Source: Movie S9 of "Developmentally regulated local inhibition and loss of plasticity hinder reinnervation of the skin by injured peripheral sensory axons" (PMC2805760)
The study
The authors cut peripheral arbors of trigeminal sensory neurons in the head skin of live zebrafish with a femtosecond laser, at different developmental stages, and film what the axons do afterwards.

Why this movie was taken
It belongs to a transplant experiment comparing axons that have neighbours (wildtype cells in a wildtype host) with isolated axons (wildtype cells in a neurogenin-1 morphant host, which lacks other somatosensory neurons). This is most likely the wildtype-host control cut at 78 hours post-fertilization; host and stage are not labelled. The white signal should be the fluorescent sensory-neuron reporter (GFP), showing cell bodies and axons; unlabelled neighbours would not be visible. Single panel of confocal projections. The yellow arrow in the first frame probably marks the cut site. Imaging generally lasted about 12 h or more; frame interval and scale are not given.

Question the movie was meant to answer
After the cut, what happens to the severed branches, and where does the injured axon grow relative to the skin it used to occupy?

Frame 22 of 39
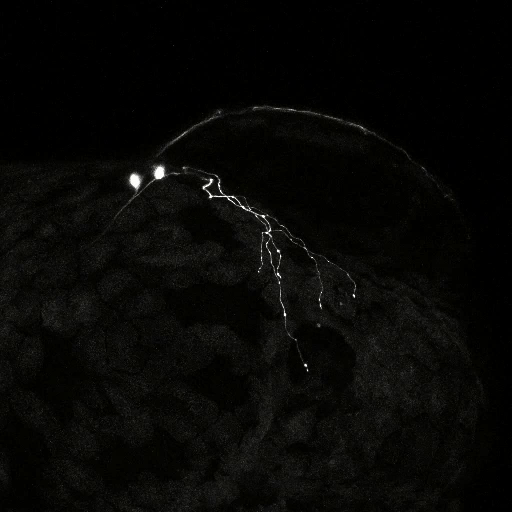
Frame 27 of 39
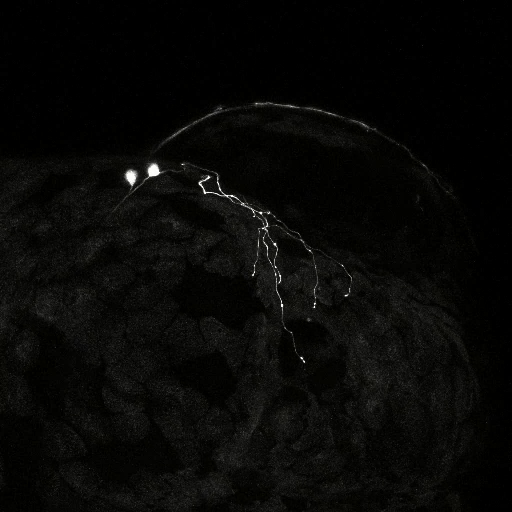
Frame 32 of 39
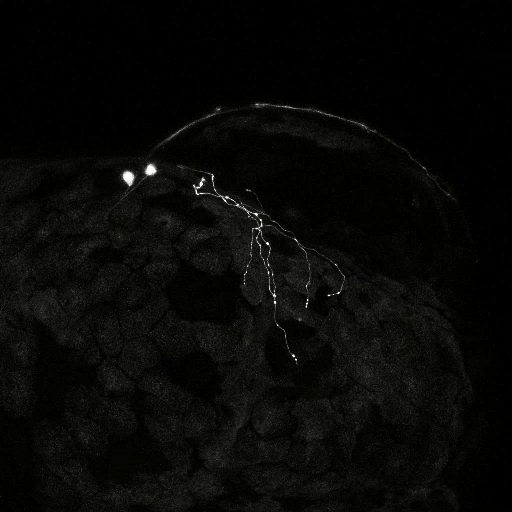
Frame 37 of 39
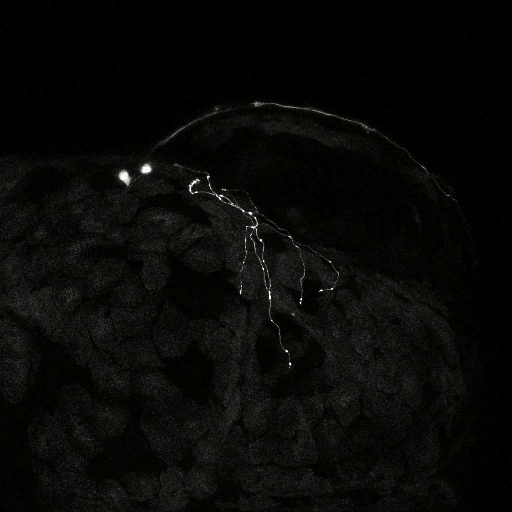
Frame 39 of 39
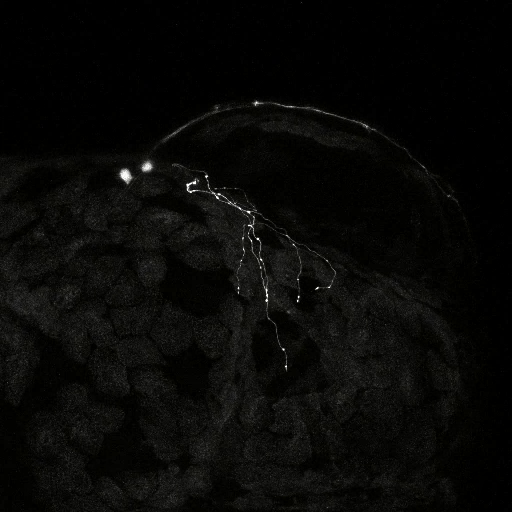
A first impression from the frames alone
Two sprouts start almost together on opposite sides of the trunk, and only the one facing away from the vacated skin survives. Seen: around frames 27-29 a short twig stands on the vacated-skin side of the trunk while a side sprout emerges on the other side. The outward sprout lengthens frame after frame; the twig shrinks to a dot by about frames 30-31 and is not clear afterwards. Inference: the two share a neuron, an age and nearly a trunk position, so a cell-wide loss of growth ability does not easily explain the different outcomes. A local cue on the vacated side, or competition for microtubules and cargo, would. This is one pair, so chance is possible.

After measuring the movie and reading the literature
Inward twig lost, outward sprout kept: one pair
On one injured fish skin nerve, two sprouts started almost together on opposite sides and only the outward one lasted, but with a single inward twig in this movie, and an inward sprout that lasted in another, nobody can say from these films whether the side decided its fate.

What cannot be done comes first. To show that facing the vacated skin decides a sprout's fate, one must compare many new sprouts by side. This movie holds one new inward sprout on the trunk, so the test cannot be run, and no label shows neighbours, microtubules or cargo.

After a branch of this trigeminal neuron is cut, the remaining trunk keeps making small sprouts. The pair that the first reader noticed is real: one pair, one neuron. With drift removed, the inner twig stands out clearly in frames 27-33 and is gone at frame 34, never exceeding about 4 pixels. The outer sprout begins as a node in frame 27 and reaches about 54 pixels by frame 39, turning back along the trunk on the way. The bases lie about 15 pixels apart by different strands, and the twig lasts a few frames longer than described.

Does side matter? On straightened trunk strips, at least five sprouts arise outward and one inward; three of five outward ones persist and the single inward one does not. The lean fits the reader's idea but is not significant, p=0.22 for births and 1.0 for fate. In this count, two outward sprouts also die, so facing away does not guarantee survival.

Facing inward does not always mean loss. In supplement 05, probably the 78-hour cell of Fig 2G-H, one new sprout grows inward, skirts the debris and persists to the end. In this movie an inward branch below the fork also grows and persists, and Fig 3F draws it ending inside the denervated zone. That branch is weaker evidence, because stubs are already there before the cut. In supplement 11 all three sprouts persist, the one nearest the vacated side stalling. Supplement 04 shows clusters on both sides; supplement 12 cannot be scored.

The lost twig never reached vacated skin: the nearest severed-branch or stump pixel was at least about 26 pixels away. A local cue would need to act at a distance. Competition is untested; the twig kept its length while its rival grew from 2 to 30 pixels.

The paper already reports avoidance of former territory, and a follow-up reports balanced growth and retraction after such cuts. Against pure chance, healthy developing axons lose few new branches. Chance exploratory retraction remains the best explanation (inference), with a side cue possible. What is new is one unreplicated pair.

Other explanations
Local cue from the vacated side, about 25%. For: the paper shows avoidance of former territory at 78 hpf; trunk births lean outward 5 v 1 and inward survival is 0 of 1 v outward 3 of 5. Against: neither difference is significant; the twig was only 4 px long and at least about 26 px from the nearest severed-branch or stump pixel, and Fig 3F draws the fork outside the denervated zone; the below-fork inward branch is drawn ending inside it; suppl. 05 inward sprout persists. An outward lean could equally reflect tissue or neighbours on the other side, which are not labelled.
Competition for microtubules or cargo, about 8%, untested. For: sprout extends while twig stays short. Against: twig holds 4 px while the sprout goes from 2 to 30 px, so no graded trade-off.
Artefact (focus, projection, fold), about 2%. Against: twig is at least 3 times the highest background box in seven consecutive frames. Loss in z cannot be strictly excluded; drift and rising background are present.

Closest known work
PMC2805760 (opened, source): nearest. Same cell and same avoidance at arbor scale; it does not score fates of paired trunk twigs by side. What is left as new is one unreplicated pair.
PMC3101194 (opened, passages): precise axotomy of zebrafish skin sensory axons raises growth and retraction in balance and vacated skin is avoided; no comparison by trunk side.
PMC9596160 (opened, passages): wild-type zebrafish sensory axons lose about 12-14% of new branches, klc4 mutants about 58-62% without directional bias; younger, uninjured neurons.
PMC3780720, PMC2726581: search listings only, not opened.

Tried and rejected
My first report said side does not decide survival; narrowed after the trunk census showed an outward lean and after the pre-cut frame showed stubs where the persisting inner branch later grows. Earlier pooled side tests (p=0.49 and 1.0) mixed old stubs with new sprouts and are replaced by a check. An automatic tip tracker for the inner branch jumped to a neighbour in many frames; only frames 13-20 and 28 used. The automatic twig counter in a check also counts strands leaving the bundle; used only as an aid to viewing. The nearest-severed-pixel distance may include the cut stump, so it is an approximate lower bound. Frame interval unknown, so lifetimes are in frames.

